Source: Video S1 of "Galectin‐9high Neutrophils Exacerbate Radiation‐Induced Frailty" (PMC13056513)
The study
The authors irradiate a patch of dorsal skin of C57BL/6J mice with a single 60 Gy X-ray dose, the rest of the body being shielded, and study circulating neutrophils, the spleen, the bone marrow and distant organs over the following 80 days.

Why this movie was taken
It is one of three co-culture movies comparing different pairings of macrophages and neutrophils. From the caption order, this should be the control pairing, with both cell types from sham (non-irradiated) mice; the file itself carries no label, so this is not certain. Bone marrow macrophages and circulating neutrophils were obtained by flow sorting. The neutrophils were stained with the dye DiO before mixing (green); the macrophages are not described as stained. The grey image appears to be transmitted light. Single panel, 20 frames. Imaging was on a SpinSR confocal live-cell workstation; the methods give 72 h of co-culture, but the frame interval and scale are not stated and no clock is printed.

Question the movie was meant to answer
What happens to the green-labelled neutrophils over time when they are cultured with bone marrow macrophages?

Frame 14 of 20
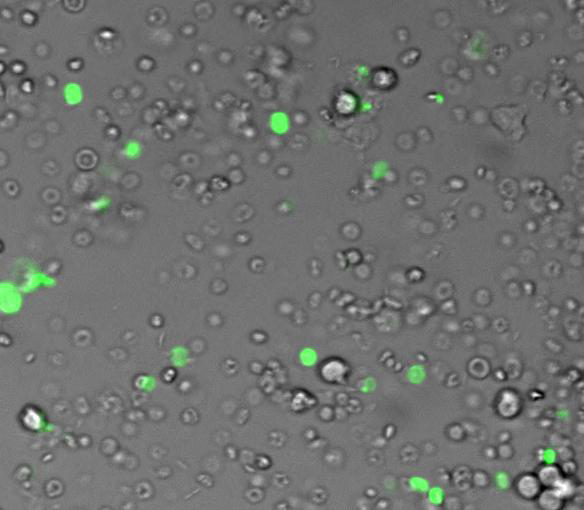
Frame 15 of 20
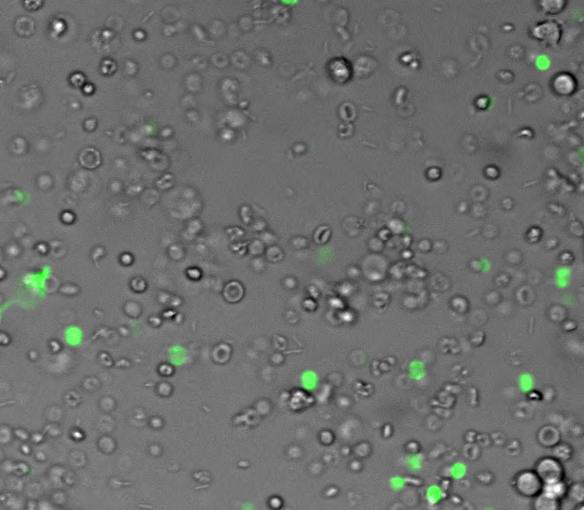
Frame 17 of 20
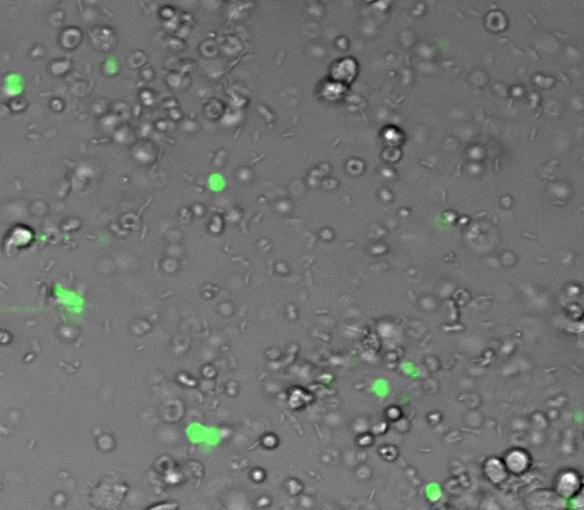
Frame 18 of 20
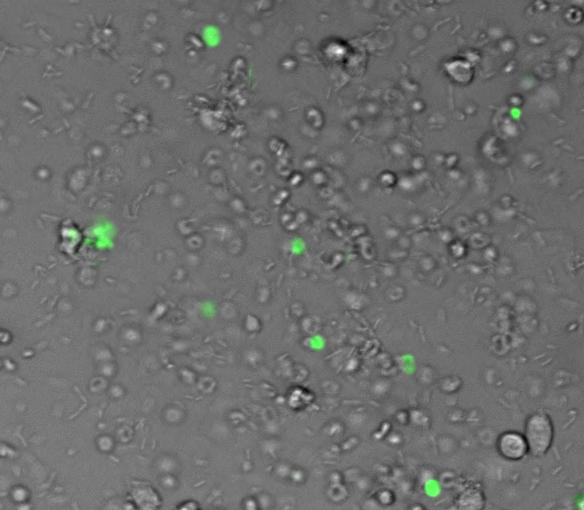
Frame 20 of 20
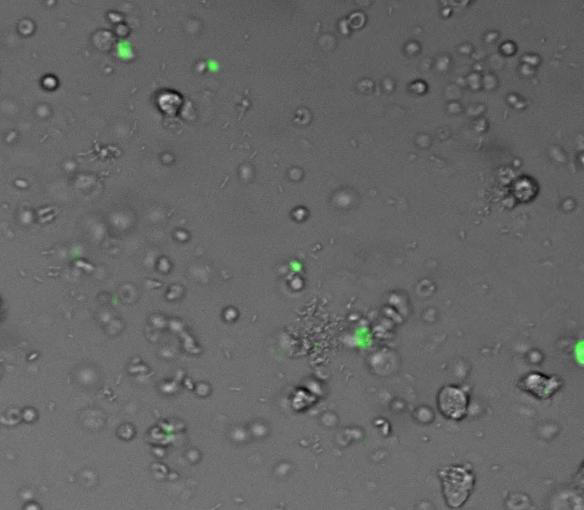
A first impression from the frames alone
Rod-shaped particles spread through the co-culture late, as labelled and unlabelled cells thin out. Seen: thin unlabelled rods are rare early, recognisable by about frame 15, and widespread in frames 16-19, some in chains or angled pairs. DiO-positive bodies decline most steeply over the same late frames, and smooth large spheres give way to granular shapes. Inference: bacterial overgrowth is the simplest reading. It would offer a cause of neutrophil loss other than efferocytosis, and would itself stimulate and occupy phagocytes. Edge-on red cells or crystals are less likely because the rods are thin, numerous and appear late.

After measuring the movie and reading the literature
Bacteria-like rods overgrow all three published co-cultures
In three of three supplementary movies said to show macrophages eating neutrophils, thin rods that look like growing bacteria appear partway through, most heavily in Video S2, so the late frames are not clean evidence about clearance; whether the rods cause any neutrophil loss is untested.

What cannot be tested comes first: no stain, plate, PCR, sterile well or neutrophil-only well accompanies these movies, so bacterial identity is inferred from form and growth, and no cause of neutrophil loss is established.

The rods themselves are seen in three of three movies. In Video S1 the medium is clean through about frame 13, isolated thin rods appear at 14-15, and many are present by 16-19, some end to end or in angled pairs; frame 20 has a colony-like mass. A ridge detector holds a false-positive floor near 36, then climbs from 59 to 153 over frames 14-18. With labels hidden, 0 of 26 S1 tiles before frame 14 and 5 of 14 afterwards held rods; in S2, 0 of 6 early and 13 of 15 later frames; in S3, 0 of 13 and 4 of 7, with uncertain tiles. S2 becomes a lawn by about frame 15. Growing bacteria fit best. The case is weakest in S3, and some measures did not follow the rods: blinded S1 tiles at 16-17 were negative, and a second detector and a contrast index were confounded.

The first reader's further idea, that rods explain the cell loss, gains only limited support. S1 had lost about a third of its DiO area by frame 12, and a quarter of its unlabelled contrast area by frame 13, before rods were visible. Within S1, rod count and DiO area show no association once drift is removed (rho -0.08), nor over frames 14-20 (rho -0.07). Its loss steepens best at frame 17, and only on a log scale. S2 is the better case: its loss steepens at frame 12-13, as the lawn forms (p=0.018 linear, 0.003 log), while S3, with sparse rods, shows no break or net loss. But S1 ends as low as S2 (0.15 and 0.13) with far fewer rods, and three movies cannot separate rods from pairing, density or focus. Efferocytosis, spontaneous death and reverse causation all remain.

The paper does not mention rods in the passages read; Methods 2.10 gives no sterility detail, Figure 4R is too small to show them, and supplement legends S1-S16 show no such assay. Unnoticed bacteria damaging primary cultures is already known (PMC3439989), and a bacterial toxin can instead slow efferocytosis (PMC5064327), so the bias could go either way.

Verdict: an ordinary culture artefact. It makes frames after about 7 in S2 and 14 in S1 and S3 unsafe as evidence about clearance, without showing that the paper's conclusion is wrong. Gram stain or 16S PCR of retained medium, and a sterile repeat with a neutrophil-only well, would decide it.

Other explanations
1. Edge-on red cells (about 1%): visible from frame 1, thicker and higher contrast, and would not fill the S2 field while cells thin out.
2. Crystals, fibres, NET threads or debris (about 3%; perhaps 10% for S3): uniform length, angled pairs and the colony in S1 argue against; S3 has fewer clear rods and more cell debris. A DiO-positive strand in S1 frames 14-17 is separate from the unlabelled rods.
3. Focus change revealing an existing layer (about 1% as the whole account): three different onsets and progressive filling argue against, but focus does alter counts.
4. For the DiO loss: efferocytosis, spontaneous death, detachment, bleaching or defocus. Favoured for the early loss in S1 and S2, and able to explain the late loss too. The paper's CCK-8 assay has sham neutrophils dying faster than GAL-9high ones (Fig 4B).
5. Reverse direction: dying cells feed bacteria. Not excluded.
6. Bacteria from irradiated mice (about 5%): the presumed sham well also has rods.

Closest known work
PMC3439989 (opened passages), nearest: unnoticed bacterial colonies in primary human granulosa cultures prepared without antibiotics, found by electron microscopy after 144 h, disrupting adherence and destroying cells. Same: contamination of primary cells that alters the readout. Differs: cell type, controlled comparison with antibiotics, bacteria identified. Left as new: only that it happens in these three movies.
PMC5064327 (opened passages): S. aureus alpha toxin reduces macrophage uptake of neutrophils, i.e. less clearance, opposite to the proposed late loss.
PMC13056513 (opened): source; rods not mentioned in passages read.
PMC12229712 (abstract only): macrophages capture live neutrophils infected with Porphyromonas gingivalis; deliberate infection.
PMC2292684 (abstract only): bacteraemia after whole-body irradiation; here irradiation is local and a presumed sham well is affected.

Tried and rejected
Oriented-filter detector: high rim baseline, false peak in S3 frames 6-8. Local contrast: confounded by crowding and focus. Ridge counts saturate in lawns, so S2 and S3 rest on blinded tiles. Hough sizing failed, so no micrometre scale. Slope comparison at a break chosen from rod onset (S1 -0.061 to -0.271, S2 -0.030 to -0.202 per frame) was replaced by a free-break test, which moved the S1 break to frame 17. Detrended rod-DiO association in S1: none. Motility not testable at about hourly sampling.

